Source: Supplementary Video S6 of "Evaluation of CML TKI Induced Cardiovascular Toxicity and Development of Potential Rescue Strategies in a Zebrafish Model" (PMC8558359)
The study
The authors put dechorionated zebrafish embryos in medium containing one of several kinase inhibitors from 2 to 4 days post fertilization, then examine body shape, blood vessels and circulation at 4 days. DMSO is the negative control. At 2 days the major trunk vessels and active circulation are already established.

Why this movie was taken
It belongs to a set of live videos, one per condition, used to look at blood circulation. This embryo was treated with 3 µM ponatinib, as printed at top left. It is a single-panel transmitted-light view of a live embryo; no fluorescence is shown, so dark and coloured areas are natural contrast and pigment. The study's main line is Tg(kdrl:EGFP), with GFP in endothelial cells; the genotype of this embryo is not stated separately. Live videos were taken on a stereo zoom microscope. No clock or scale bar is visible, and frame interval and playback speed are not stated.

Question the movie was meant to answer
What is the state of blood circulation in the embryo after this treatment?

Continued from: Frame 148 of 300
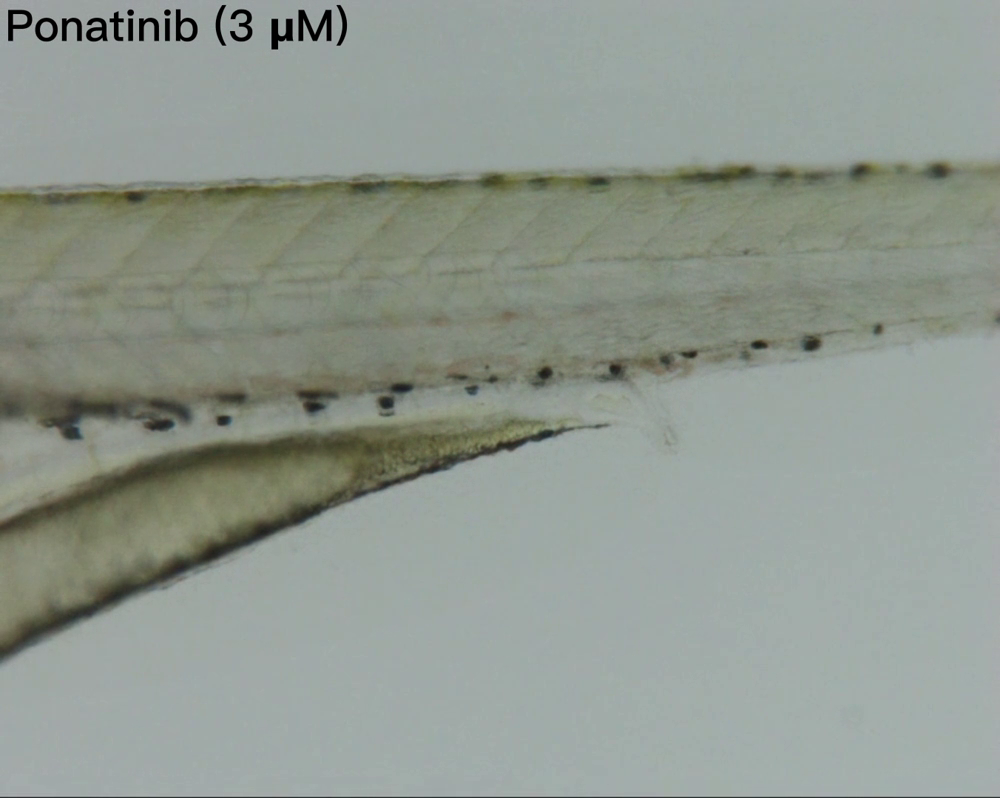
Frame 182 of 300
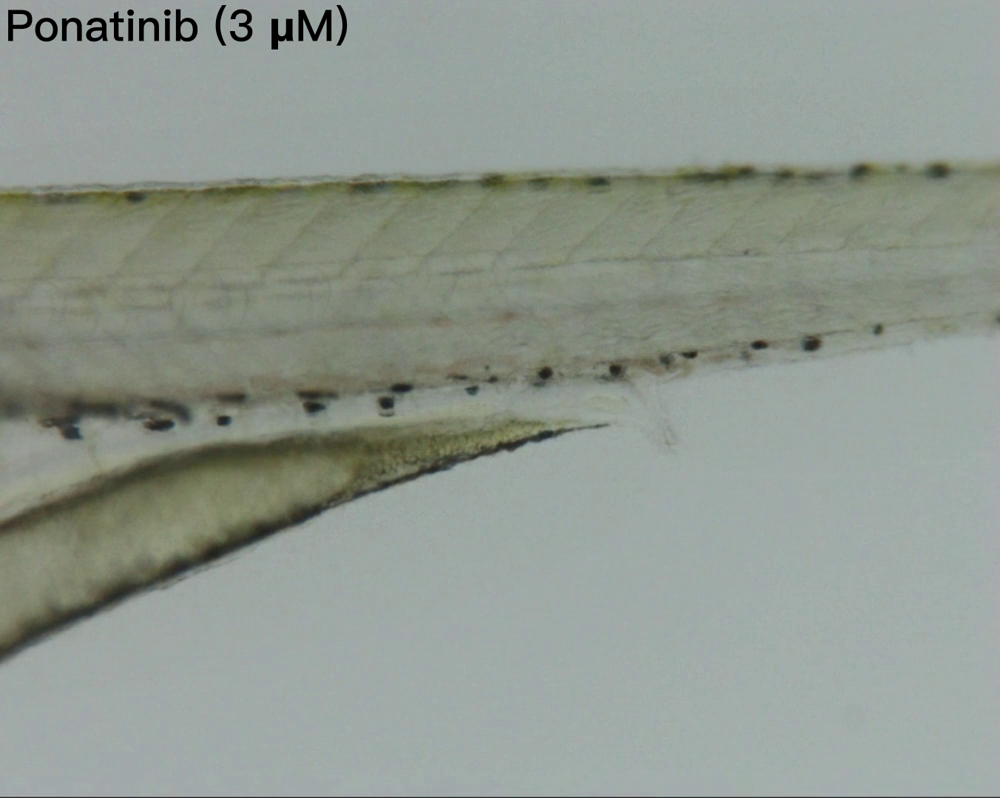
The trunk circulation remains arrested, with no visible change over this interval. Erythrocytes in the ventral streak and in the curved patch behind the vent keep their positions beside the melanophores, and the reddish spots along the axial line do not advance or rock. The hindgut remains closed ahead of the vent.

Sustained stasis would also change the vessels themselves. In other zebrafish work, endothelial cells sense the shear of passing blood and switch on flow-dependent genes such as klf2a, and vessel segments that lose flow can narrow or be pruned. If flow stopped well before filming, some thinning or loss of vessels at 4 days could therefore be a consequence of the arrest, while direct inhibition of VEGF receptors by ponatinib, which reduces intersegmental vessel formation in younger zebrafish (PMC6112840), could produce a similar result. This movie shows neither when flow stopped nor the endothelium, so it cannot establish which came first.

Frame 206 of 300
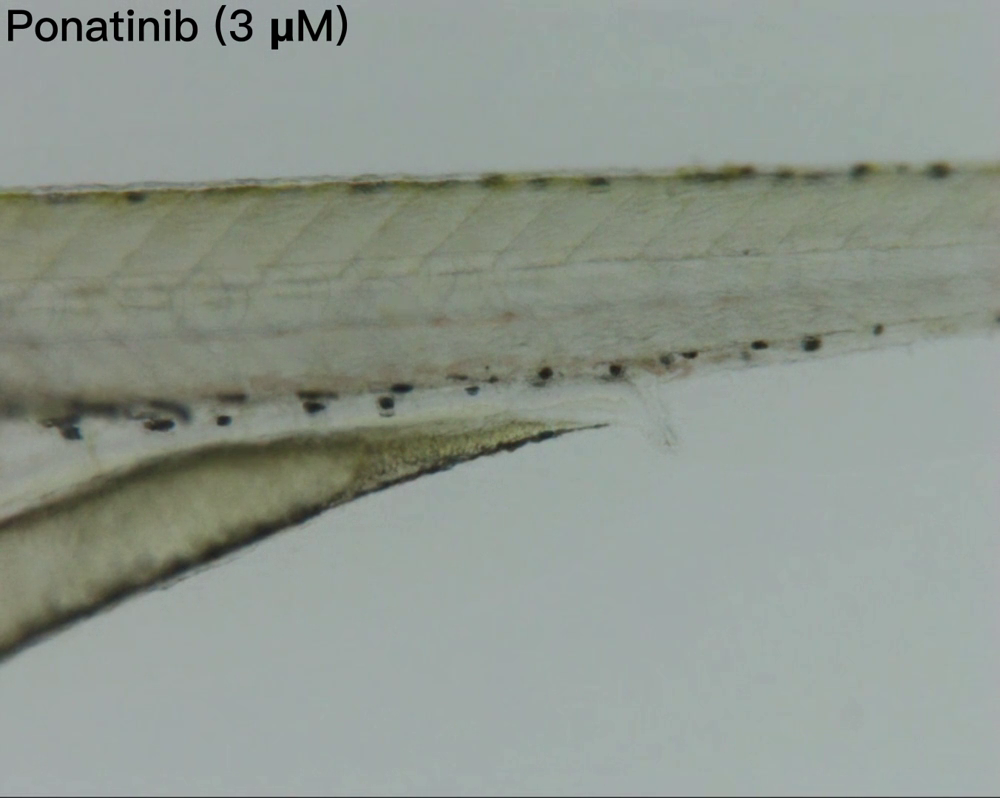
The trunk circulation remains arrested: erythrocytes in the ventral streak and in the curved patch behind the vent keep their places beside the melanophores, and the axial streak only softens along with the surrounding muscle. The hindgut begins to relax, as a thin band of lumen starts to extend headward from the pouch beside the vent. The loose strand below it is probably part of the vent, where the hindgut and pronephric ducts open through the fin fold; the DMSO embryo of the same set has a similar one.

The remaining red cells also look few. Zebrafish erythrocytes at this age come mainly from the primitive wave made before treatment began, so a shortage in the trunk more likely reflects pooling near the heart and yolk, or bleeding elsewhere, than failed new production. This is a guess, because those regions are out of view and pale, unmoving cells are easily missed.

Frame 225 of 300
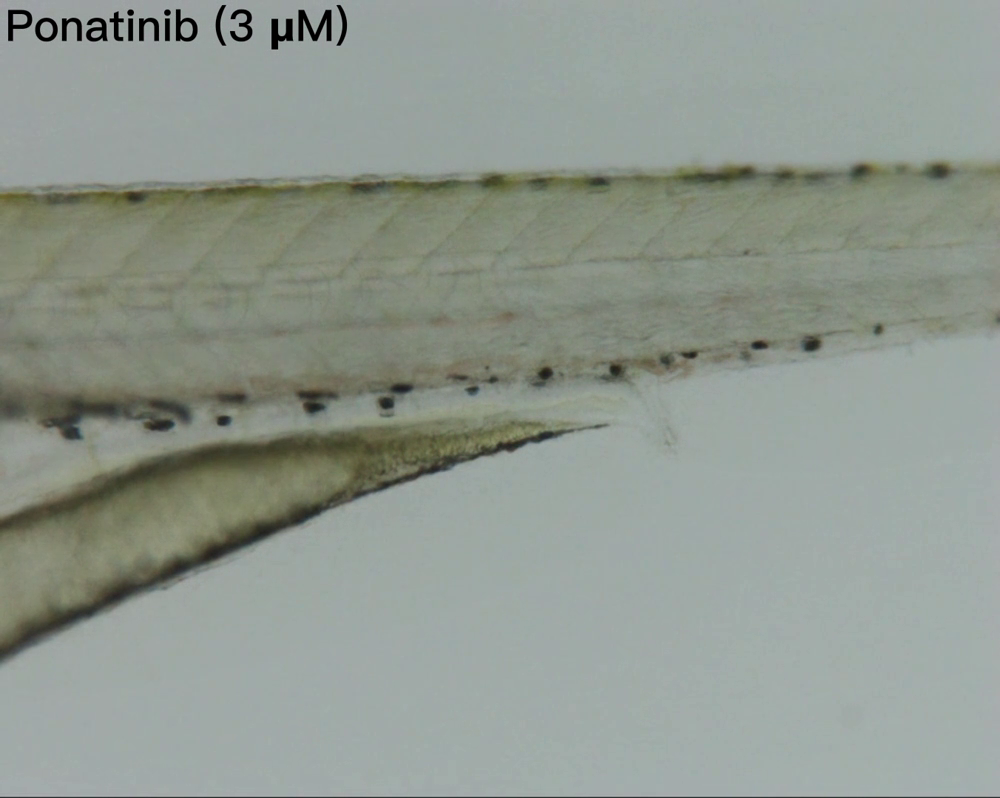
The trunk circulation remains arrested: erythrocytes in the ventral streak and in the curved patch behind the vent keep their places beside the melanophores, and nothing advances along the axial streak. The hindgut lumen continues to reopen, starting nearest the vent and spreading headward, so contents may be returning from the pouch as the muscle relaxes. The most anterior visible stretch of the yolk's upper edge also lifts slightly, perhaps because the overlying gut moves.

The curved patch keeps a narrow, looped outline, which suggests that its red cells are still held inside a vessel, probably a channel of the caudal vein or its plexus, and have not spread through the tissue as a bleed. In other work, slowed flow leaves extra loops in the caudal vein unpruned (PMC8318303), so the shape could itself reflect poor flow. If the patch is a vessel, at least some venous lumen persists here. A small, settled haemorrhage could look similar without a vessel marker, and an open vein would not show that the arteries feeding it are open. The cause of the arrest therefore remains unresolved.

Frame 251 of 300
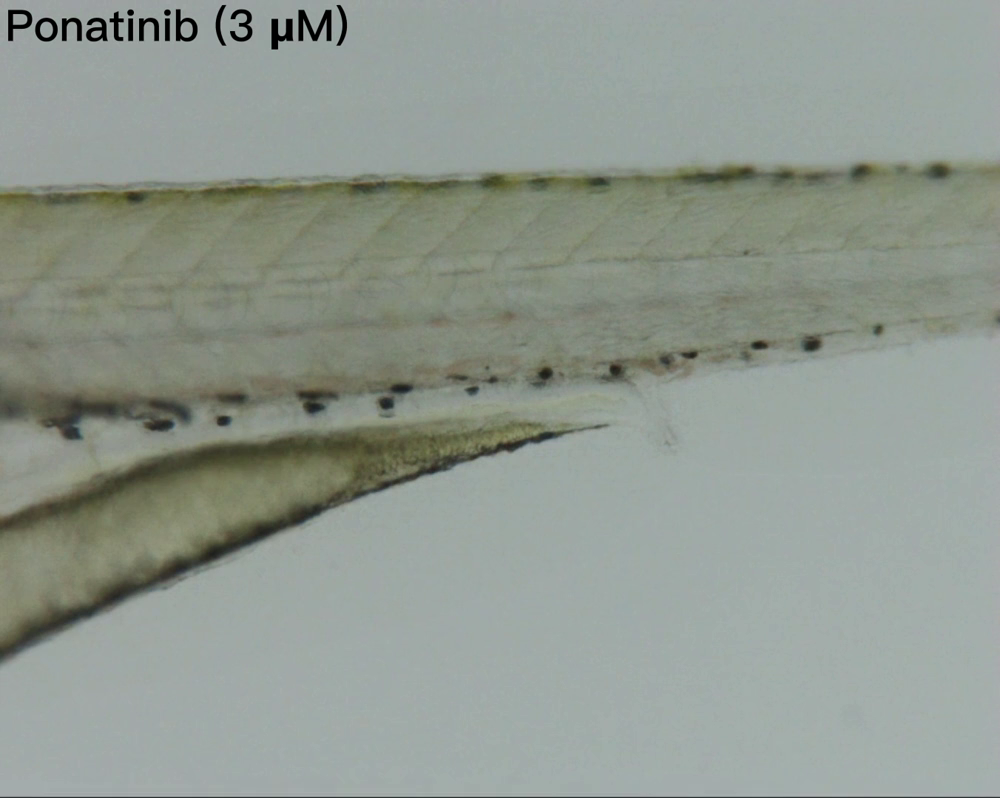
The trunk circulation remains arrested. Erythrocytes in the ventral streak and in the curved patch behind the vent keep their places beside the melanophores. The axial reddish spots look slightly paler by the end, but the neighbouring muscle loses contrast too and nothing moves along the line, so this does not show blood leaving. The hindgut lumen widens further, still to only about half its height at the start of the movie.

Arrest here need not mean arrest throughout the embryo. In other zebrafish work, blood can keep circulating through the head or over the yolk while bypassing the trunk, for example when the aorta is blocked or an abnormal artery-to-vein connection returns blood to the heart early. The trunk would then lie still even though the heart pumps. Such a bypass is only a possibility here, and the heart, head and anterior yolk vessels are out of view. The movie therefore supports loss of visible flow in the trunk and anterior tail, but not complete circulatory failure.

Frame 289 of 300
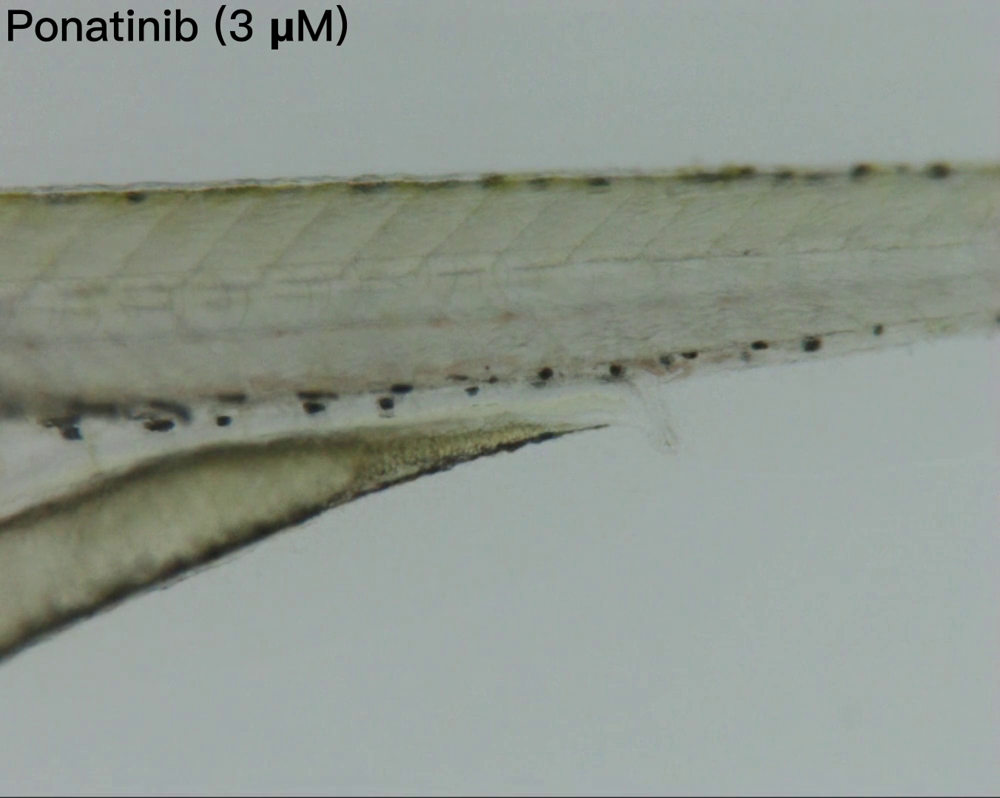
The trunk circulation remains arrested. Erythrocytes in the ventral streak and in the curved patch behind the vent keep their places beside the melanophores, and the axial reddish spots stay put as their contrast varies along with the surrounding tissue. The hindgut lumen widens a little more and then settles.

The movie's answer is therefore no visible blood flow in this stretch of trunk and anterior tail. Because the major vessels normally carry blood by 2 days, ponatinib probably stopped an established circulation and did not simply prevent it from starting, but this embryo's flow before treatment is not shown. The embryo is not simply dead: its gut has closed and reopened, and clear muscle argues against advanced tissue death, which would turn it opaque. The DMSO embryo filmed in the same set has moving red cells in its aorta, cardinal vein and intersegmental vessels, which supports linking the arrest to ponatinib, but one embryo of each cannot show how often it occurs.

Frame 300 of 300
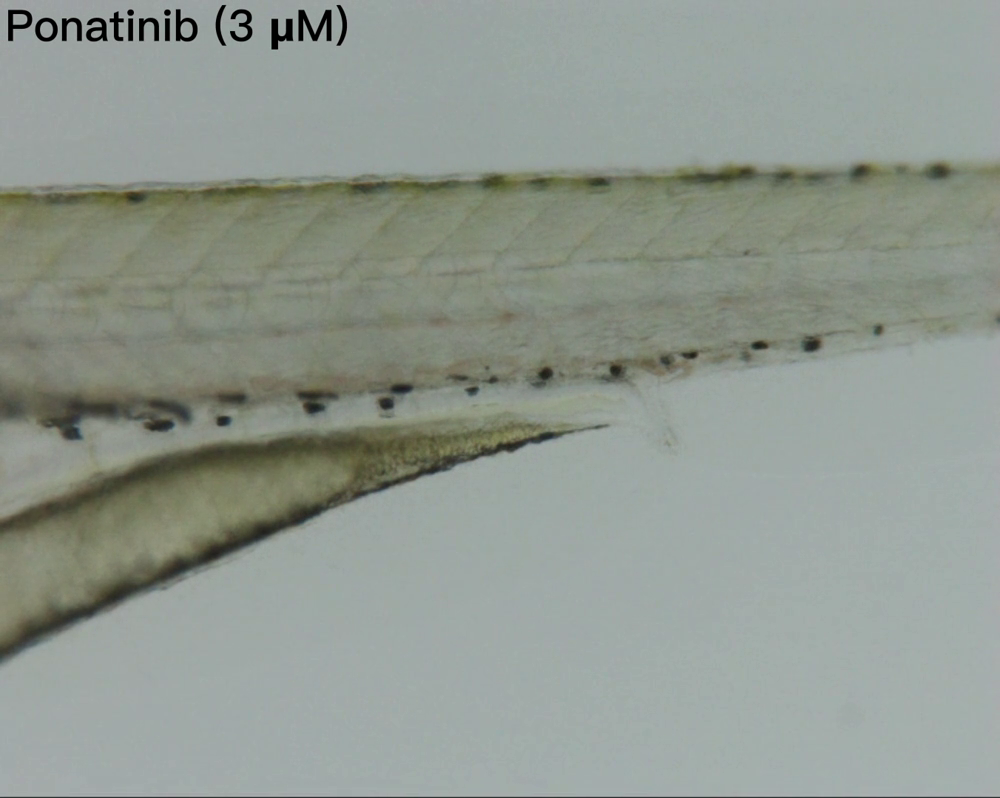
The trunk circulation stays arrested to the end of the movie, with no visible change over this last interval. Erythrocytes in the ventral streak and in the looped patch behind the vent keep their places beside the melanophores, and the axial reddish streak only softens together with the surrounding muscle.

Ponatinib is known to cause arterial occlusion in patients, so this stasis invites comparison, but the movie does not show that the same process is at work. Zebrafish at this age can already form clots, and still blood is more prone to clot, so any clot in these vessels could be a cause or a consequence of the arrest. The firm conclusion is loss of visible flow in this trunk and anterior tail region. Whether the heart, the endothelium or both failed remains unknown.

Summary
In a healthy embryo, the heart drives blood tailward through the dorsal aorta and it returns through the veins below, with red cells as natural flow tracers. Here, few red cells are visible. Those in the ventral streak and the looped patch behind the vent, probably in the veins, keep their places beside the ventral melanophores from frame 1 to 300, without advancing or rocking. The axial reddish spots, probably stranded in the aorta, vary in contrast, but so does the neighbouring muscle. The muscle blocks stay clear and sharply bounded, so no advanced tissue death is visible.

The hindgut does move. Its lumen is distended and blunt in frame 1, tapers toward the vent by frame 65, and closes between about frames 82 and 101, leaving a small pouch beside the vent. From about frame 190 to 251 it reopens, from the vent side headward, to roughly half its first height. Real times are unknown because the frame interval is not given.

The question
Blood circulation in this stretch of trunk and anterior tail shows no visible flow after 3 µM ponatinib. The vessel regions change no more from frame to frame than the muscle does. The same test on the DMSO embryo of the set picks out moving blood in the aorta, cardinal vein and intersegmental vessels. The movie answers clearly for visible local flow but only partly for the whole embryo, since the heart, head and anterior yolk vessels are out of view. Very slow flow or sparse, pale cells could be missed. It does not show whether pumping failed, vessels closed or clots formed. In other zebrafish work, ponatinib lowered cardiac output and blood velocity without visible clots (PMC9570146) and suppressed intersegmental vessel formation through VEGF receptor signalling (PMC6112840), so both routes are plausible. More embryos are needed to show how often flow stops.

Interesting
First, the hindgut closes and reopens while melanophores and muscle beside it stay fixed, so focus or drift does not explain it. Gut smooth muscle probably still contracts without local blood flow, as regular contractions are expected by 4 days (PMC7859111). I am confident of the change, less so of its cause, since contents could also shift passively or leave through the vent. Timed high-magnification imaging with a fluorescent gut tracer would test it.

Second, embryos of the same set given 3 µM ponatinib together with valsartan or azilsartan, two angiotensin receptor blockers, show moving blood in the trunk. Angiotensin signalling may therefore contribute to the arrest. My confidence is low, with one embryo per condition. Counting embryos with flow, and testing a knockout of the angiotensin receptor, would help.

Third, the looped red-cell patch suggests that a venous channel persists without flow. I am moderately confident, although a settled bleed could look similar. Imaging kdrl:EGFP with a gata1:DsRed red-cell reporter, and a tracer injected into the blood, would show whether the lumen is open; filming the heart would separate pump failure from blockage.

